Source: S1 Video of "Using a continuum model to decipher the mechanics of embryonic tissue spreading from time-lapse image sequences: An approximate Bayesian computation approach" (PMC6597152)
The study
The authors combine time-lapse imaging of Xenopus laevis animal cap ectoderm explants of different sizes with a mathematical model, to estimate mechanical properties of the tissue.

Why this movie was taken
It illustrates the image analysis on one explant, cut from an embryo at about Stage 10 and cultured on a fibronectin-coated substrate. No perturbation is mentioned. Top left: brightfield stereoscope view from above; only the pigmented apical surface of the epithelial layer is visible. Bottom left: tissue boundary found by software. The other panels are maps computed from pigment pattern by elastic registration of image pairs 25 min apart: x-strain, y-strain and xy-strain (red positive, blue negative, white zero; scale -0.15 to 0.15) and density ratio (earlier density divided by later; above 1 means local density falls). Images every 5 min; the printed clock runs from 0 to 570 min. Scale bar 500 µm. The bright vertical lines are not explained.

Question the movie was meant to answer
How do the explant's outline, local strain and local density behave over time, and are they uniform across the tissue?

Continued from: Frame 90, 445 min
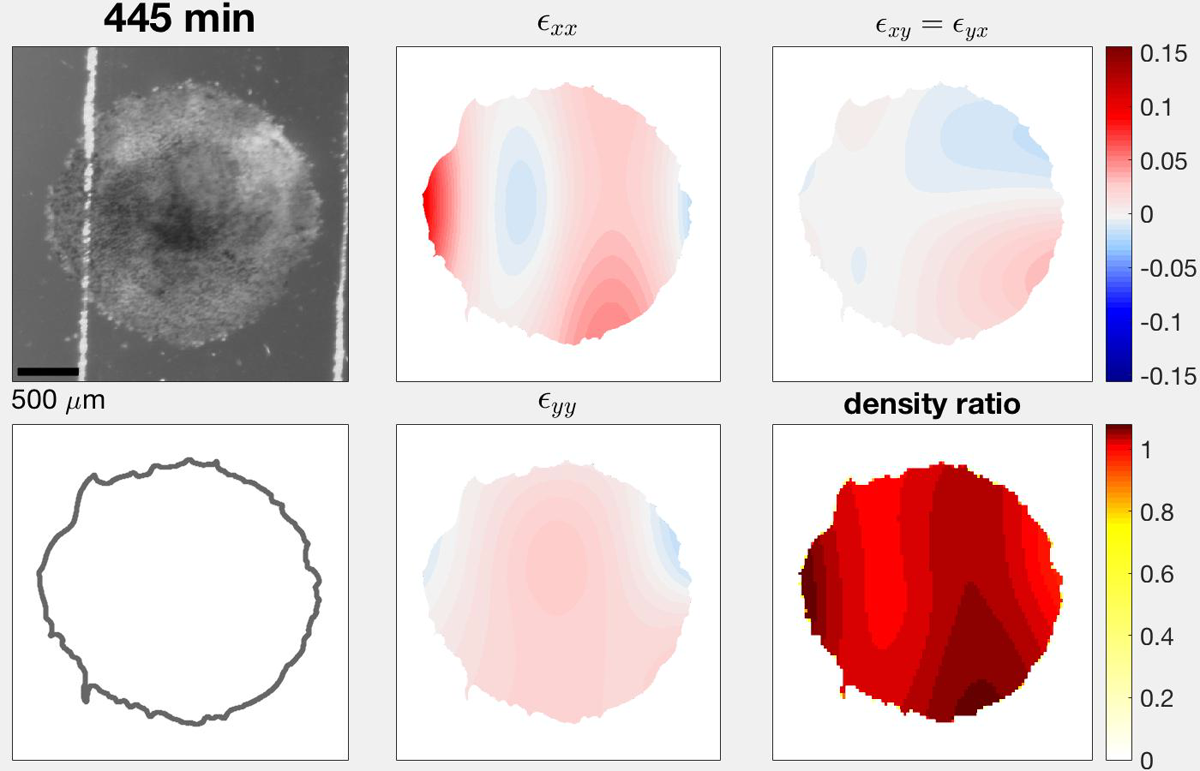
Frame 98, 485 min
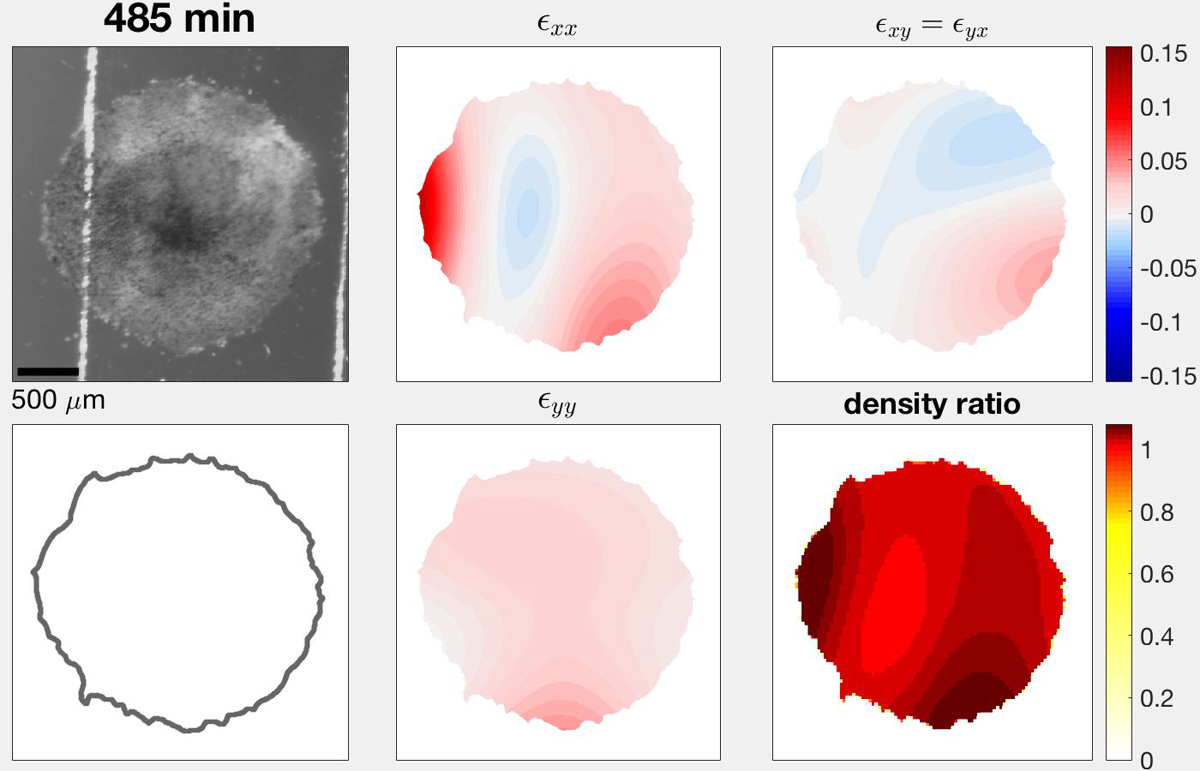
The explant keeps spreading at a steady pace, and more of the epithelium now shares the thinning. The lower margin gains about 50 µm, and the left, top and right about 30 µm each. The right sector's y-shortening fades and is gone by 470 min, leaving weak stretch in both axes there. Only a slight step back of the pale shoulder, at 460–465 min, accompanies it, much smaller than earlier slips. After these repeated losses the pale edge is only now back near where it stood at 265 min.

The lower-right tissue loses density throughout, strongly at 450 min, more mildly from 460 to 470 min, then again at the margin by 485 min. Stretch in y, earlier highest in the centre, now peaks at the lower edge alongside x-stretch, so apical surfaces there are probably widening both outward and along the margin. Renewed deep-cell traction is the likeliest driver.

Strong left x-stretch vanishes by 460 min and returns by 480 min. Its paired x-shortening inland suggests that the stationary bright line is pinning the registration as tissue moves past, so the margin's advance is more trustworthy than its strain.

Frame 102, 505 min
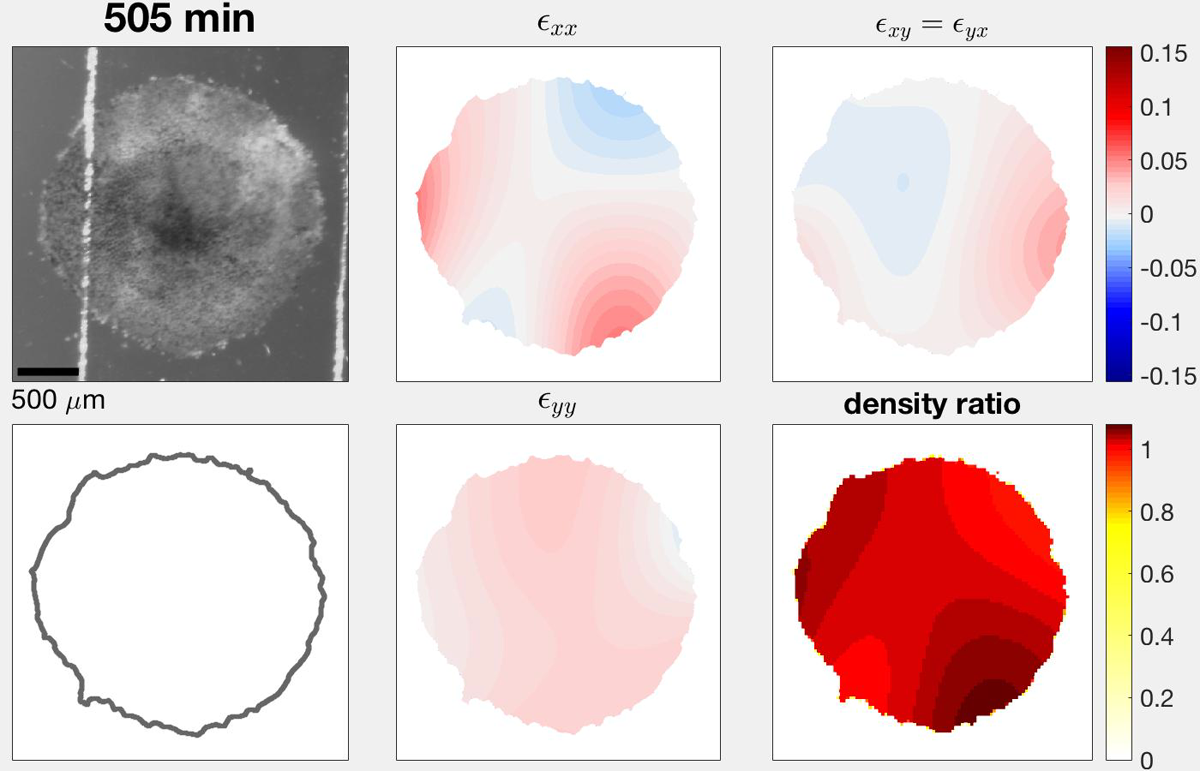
The explant is still creeping outward almost evenly: the lower, top and left margins each gain roughly 25 µm, and the right and pale upper-right margins about 15 µm. The lower-right epithelium keeps losing density, but its y-stretch fades by 505 min while x-stretch stays near 5%. Apical surfaces there are probably widening mainly along the lengthening margin, still drawn by deep-cell traction.

The pale upper-right sector is changing the other way. Slight x-shortening appears at its margin at 490 min and reaches a few percent by 505 min, with y-stretch weak, so its density is now steady or rising slightly. The outline has not pulled in. Because the maps look 25 min ahead, and such shortening preceded every earlier slip of this edge, this probably foreshadows another local snap-back. Mild apical contraction would also fit.

The strong left x-stretch drops abruptly between 500 and 505 min as its inland shortening moves and weakens, again suggesting a registration artefact.

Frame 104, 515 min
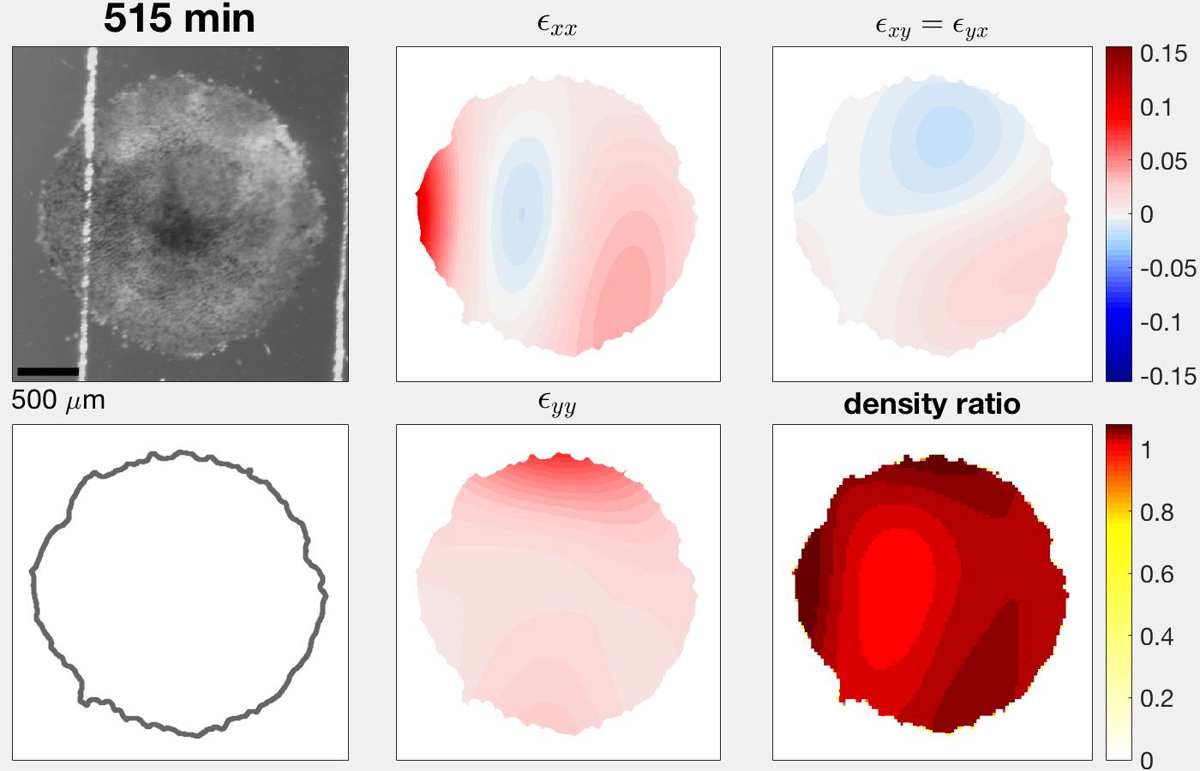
The explant gains only about 10 µm at top and bottom in these 10 min, but the pale sector slips once more. Its right flank snaps back by about 50 µm between 505 and 515 min, mostly in the first 5 min, leaving a notch in the right margin. This is the movement foreshadowed by the x-shortening mapped at 490–505 min, which is gone by 510 min. Probably the edge again lost grip under tension; actomyosin contraction remains possible.

The stretch of the epithelium is redistributing toward the top. Stretch in y, perpendicular to the top margin, appears by 510 min and reaches roughly 7% by 515 min, and density loss there rises accordingly. The lower-right focus eases slightly but persists. Probably deep-cell traction is picking up at the top, although the top edge itself has moved by no more than about 20 µm.

The left x-stretch returns to more than 10% with its paired inland shortening, again beside the bright line, so this and the inland patch of steady density are probably registration artefacts.

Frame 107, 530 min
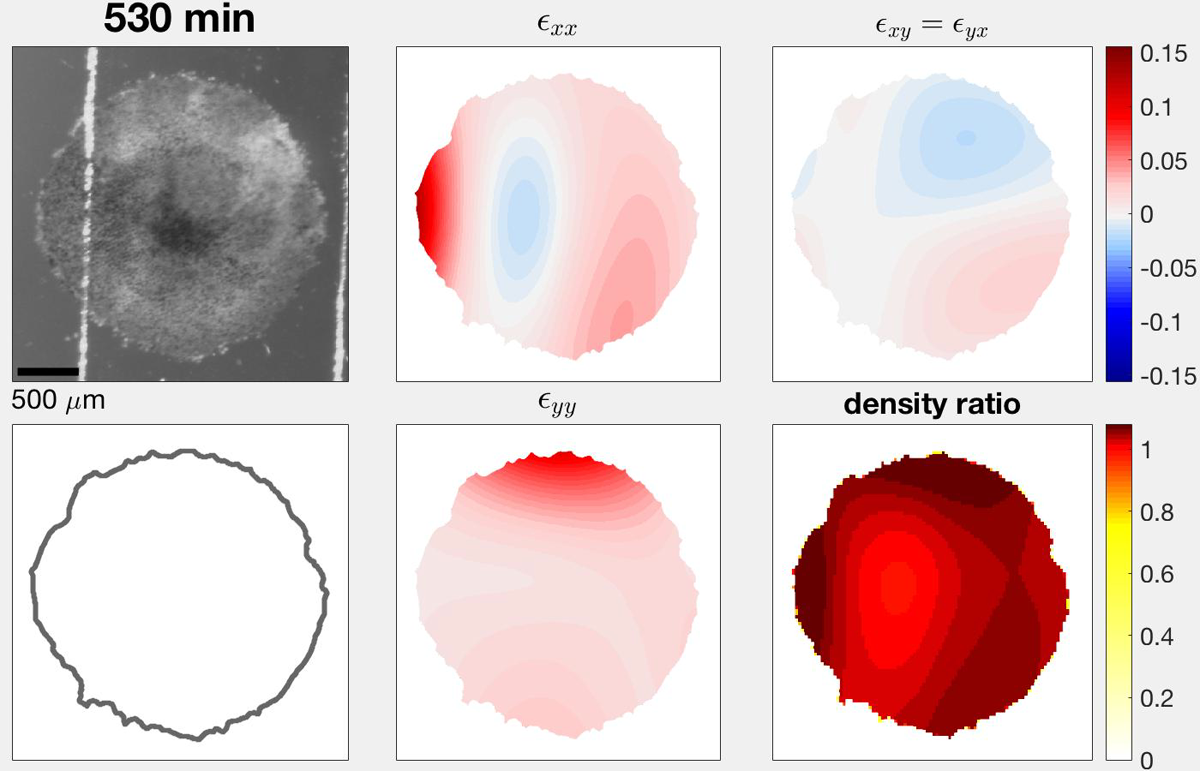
The explant is now thinning at its top and lower right at the same time, while its outline gains about 15–20 µm at the top and bottom. At the top, y-stretch dips slightly at 520 min, then climbs to roughly 8–13% by 530 min. Pigment at the top rim is indeed moving outward faster than pigment farther in, so this stretch is real, although probably overstated at the extreme edge. At the lower right, x-stretch persists near 4–5%. A band of falling density joins the two regions through the right half by 520 min and remains. Probably deep cells pull on both margins, and cell junctions spread the stretch through the epithelium between them. If the maps look ahead, the top edge should advance over the next 25 min.

The pale upper-right sector stretches mildly as its edge creeps out again after the slip at 505–515 min, and the notch left there shallows a little. The left x-stretch and inland shortening persist beside the bright line, so the apparent slight density gain there is probably a registration artefact.

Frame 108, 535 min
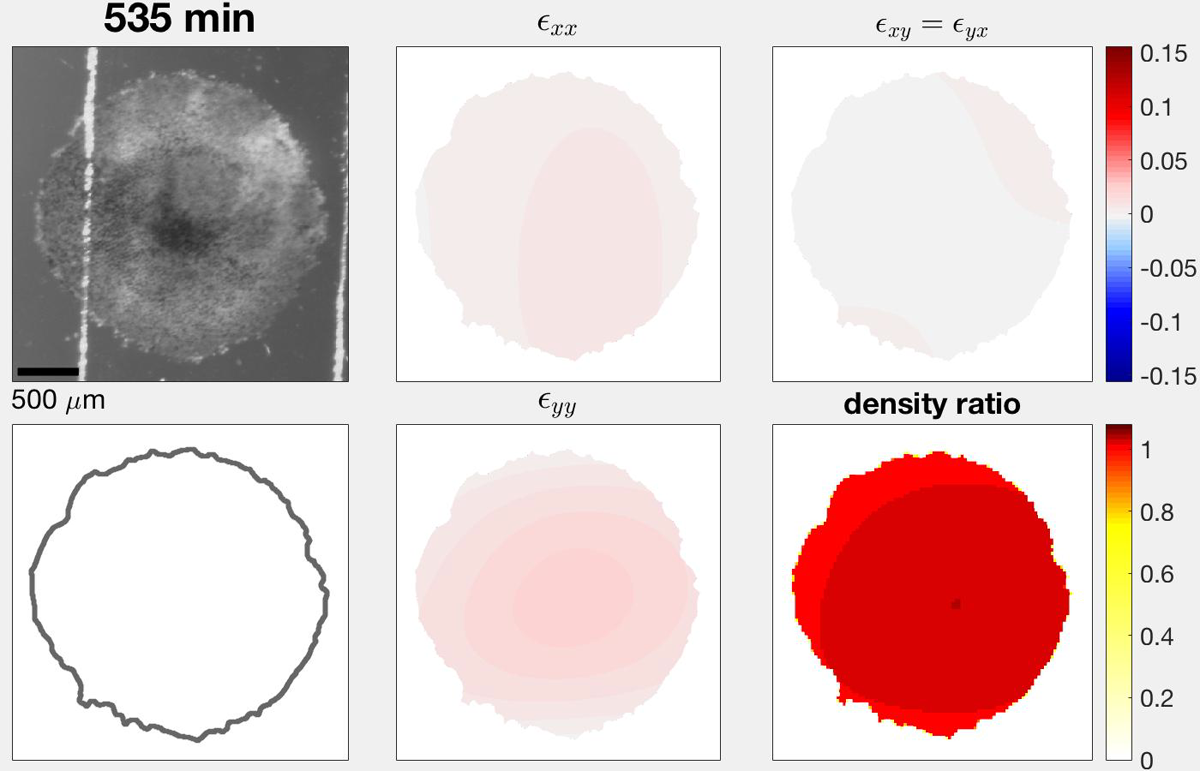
The explant shows no visible change in outline or pigment over these 5 min, yet its mapped deformation drops to a weak, nearly uniform expansion. The epithelium now registers about 1% stretch in x and about 2% in y, highest near the centre, with almost no shear and a density ratio of a few percent above 1 over most of the tissue. That is close to what the margin's recent creep, roughly 20–30 µm per 25 min on a radius near 1.2 mm, would require. It fits edge traction, probably from deep cells, being shared through cell junctions across the sheet.

The strong top y-stretch vanished together with the suspect left x-stretch and its inland shortening. Because successive comparisons overlap by 20 of 25 min, this simultaneous loss suggests a smoother registration more than a sudden release of traction. The pigment shows no matching break: the top rim keeps moving outward ahead of the tissue behind it, stretching by about 4–5% over the 25 min to now. My reading of rising traction at the top from 510 to 530 min therefore stands, while the local strain map at this moment should not be trusted.

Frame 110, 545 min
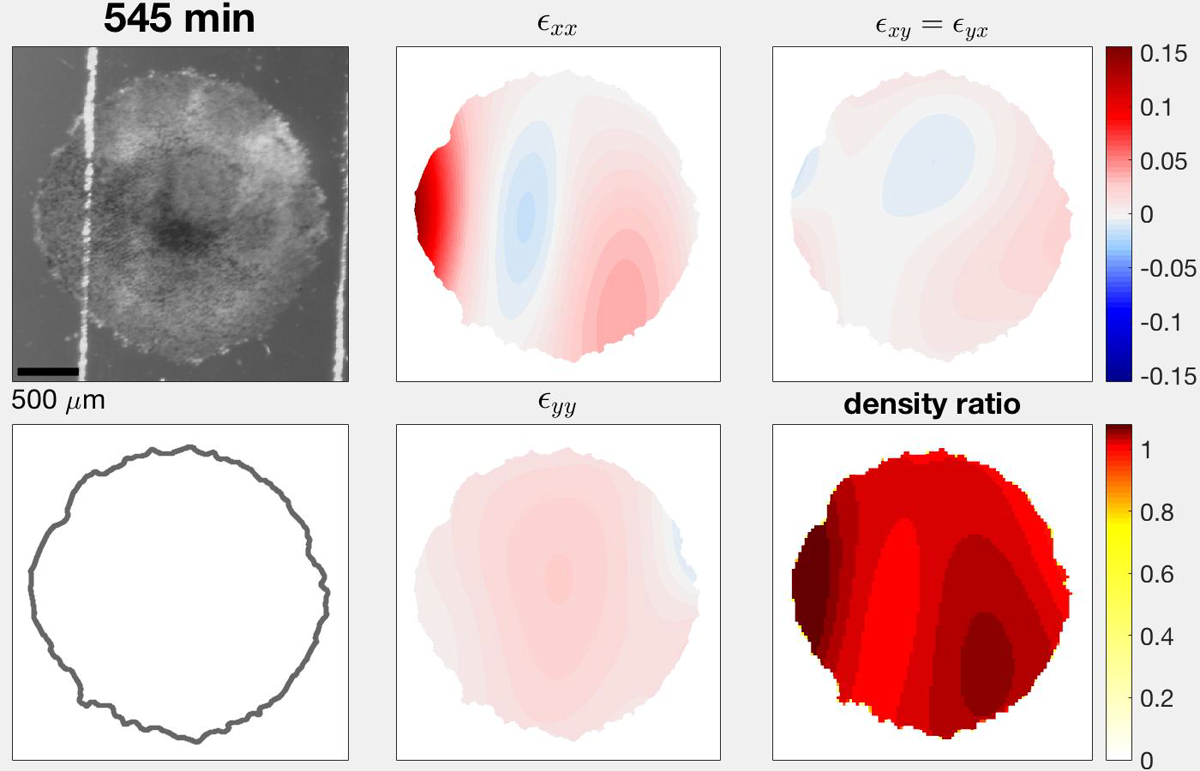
The explant shows little change in pigment over these 10 min, and slow, shared thinning of its epithelium continues. Y-stretch of about 2–3% persists through the centre in every comparison, and the density ratio stays at or slightly above 1 across the sheet. Apical surfaces inland are therefore probably still widening, as expected if cell junctions carry deep-cell edge traction inward.

The regional pattern returns abruptly. Central density loss grows slightly at 540 min, then at 545 min x-stretch reaches the 15% top of the scale at the left margin, with shortening inland, and 4–5% at the lower right. The left pair again flanks the bright line and is probably misregistration. The lower-right focus is more credible, because it also appeared earlier without that pair. The strong top y-stretch did not return with them. The top tip has gained about 40 µm since 515 min, against about 20 µm in the 40 min before 485 min, so that burst was probably real and is now easing. The slight y-shortening at the pale flank is small, but similar signals have preceded earlier slips there.

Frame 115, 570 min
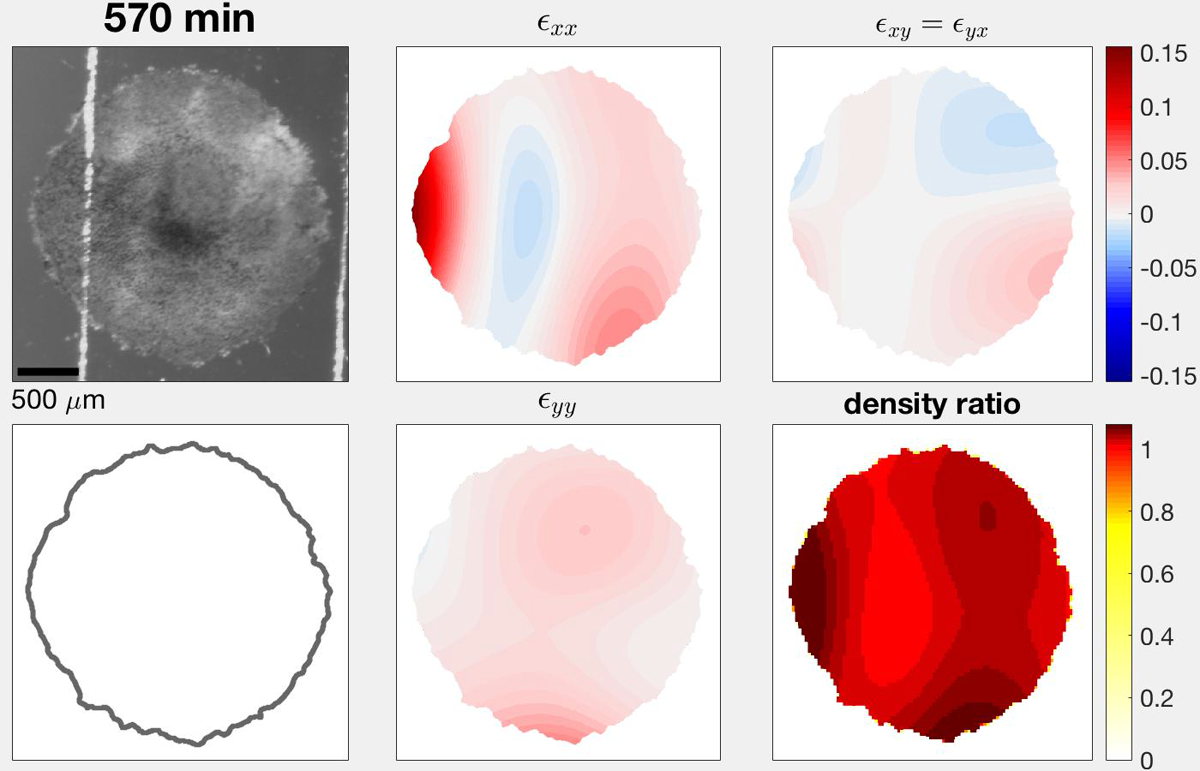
The explant ends the movie still spreading: its top and bottom margins gain roughly 20–25 µm in 25 min, the right about 15 µm and the pale upper-right margin only about 10 µm. On a radius near 1.2 mm this is compatible with the 2–3% central y-stretch mapped at 545 min, supporting thinning shared through cell junctions under deep-cell traction.

Regional differences persist. Density loss in the lower right shifts to the bottom margin by 565 min, where both x- and y-stretch reach about 5% by 570 min, while a weaker upper-right focus appears. Opposite shear above and below the right side again fits fanning. The pale flank's y-shortening grows at 550 min and is gone by 565 min, bracketing a last, small snap-back of the shoulder at 560–565 min.

The left pair persists. Pigment outside the bright line moves outward by about 16–23 µm per 25 min and pigment just inside by about 8 µm, a stretch of only a few percent, so the line is probably pinning registration and exaggerating the strain outside it.

Since clock 0 the sheet has widened from about 1.6 to 2.4 mm and rounded up, while its fastest-thinning region kept moving. Shifting traction or adhesion explains this better than fixed stiffness differences.

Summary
The explant is a pigmented epithelium over deep cells. From other work, in the intact embryo superficial cells flatten and deep cells intercalate as the cap thins and spreads (PMC4865533). Here deep cells probably also pull on fibronectin at the margin, while junctions and actomyosin transmit and resist that pull. Only the epithelium is visible, so the deep cells' role is inferred.

Over 570 min the sheet widened from about 1.6 to 2.4 mm, roughly doubling its area, and became nearly round. Spreading was brisk at first, slowed to about half between roughly 125 and 300 min, then sped up again. The pale sector led until about 190 min. Its edge then repeatedly crept out and snapped back by about 20–55 µm within 5–15 min, and it made little net headway between 265 and 450 min. From about 340 to 400 min the fastest thinning moved to the lower tissue, which had lagged, and the lower-right notch filled in the second half. Advance then became more even around the margin, with modest stretch through the centre and a persistent lower-right focus. Because the leading region changed, shifting traction or adhesion explains the pattern better than fixed stiffness alone.

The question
The outline expands and rounds, but not at constant speed: mean radius grew about 18 µm per 25 min in the first 100 min, about 10 from 125 to 300 min, and 20–25 after 325 min. A smaller explant of the same study (S2 Video) also slowed and then sped up. Neither strain nor density change is uniform. Strain is mostly a few percent per 25 min, with regional peaks that move and sometimes reverse: the pale sector stretches at 0 min but shortens and gains density at 255 min. Late maps show widespread mild density loss, strongest at the lower right (445, 515 and 570 min).

The movie answers clearly for non-uniformity, but partly for local values. Each map compares its frame with one 25 min later, so map and image times differ. The large left-margin stretch lies beside the bright line and is doubtful, as is the flat map at 535 min; the top stretch at 515–530 min is supported by pigment motion. From 305–310 min the traced outline runs ahead of the tissue at the left and lower right for much of the remaining time. These maps alone do not reveal forces.

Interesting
1. The pale edge advanced and snapped back again and again: at 190–195, 210–215, 265–280, 300–310, 345–350, 375–380, 400–405 and 505–515 min, with fainter steps at 460–465 and 560–565 min. The clear slips were each preceded by mapped shortening there by up to 25 min, except that of 210–215 min. No comparable recoil was seen at the top, left or lower margins. Spots of material stayed behind at the old margin. This could be stick–slip failure of adhesion under tension, or actomyosin pulses. The movements are certain, their cause is not. Image deep-cell protrusions, substrate contact and myosin every few seconds, with traction force microscopy.

2. The laggard lower tissue became the leader. Deep cells there may have attached late, local adhesion may have changed, or regions may differ in their own programme: dorsal cap expands more than ventral in embryos (PMC4865533). I am confident of the switch, but not its cause. Track traction and integrin adhesions in explants of known orientation, and repeat on uniform fibronectin.

3. The darkest central pigment lightened from about 0.4 to 0.75 of background brightness, and the dark patch shrank after about 260 min, although central tissue stretched. A fixed patch of tissue should enlarge, so its visible shrinkage is probably loss of contrast. Pigment may be diluting as apical surfaces widen, or tissue may be thinning. Lightening is clear, interpretation speculative. Measure apical areas, thickness and cell number by confocal imaging with membrane labels and lineage-marked deep cells.

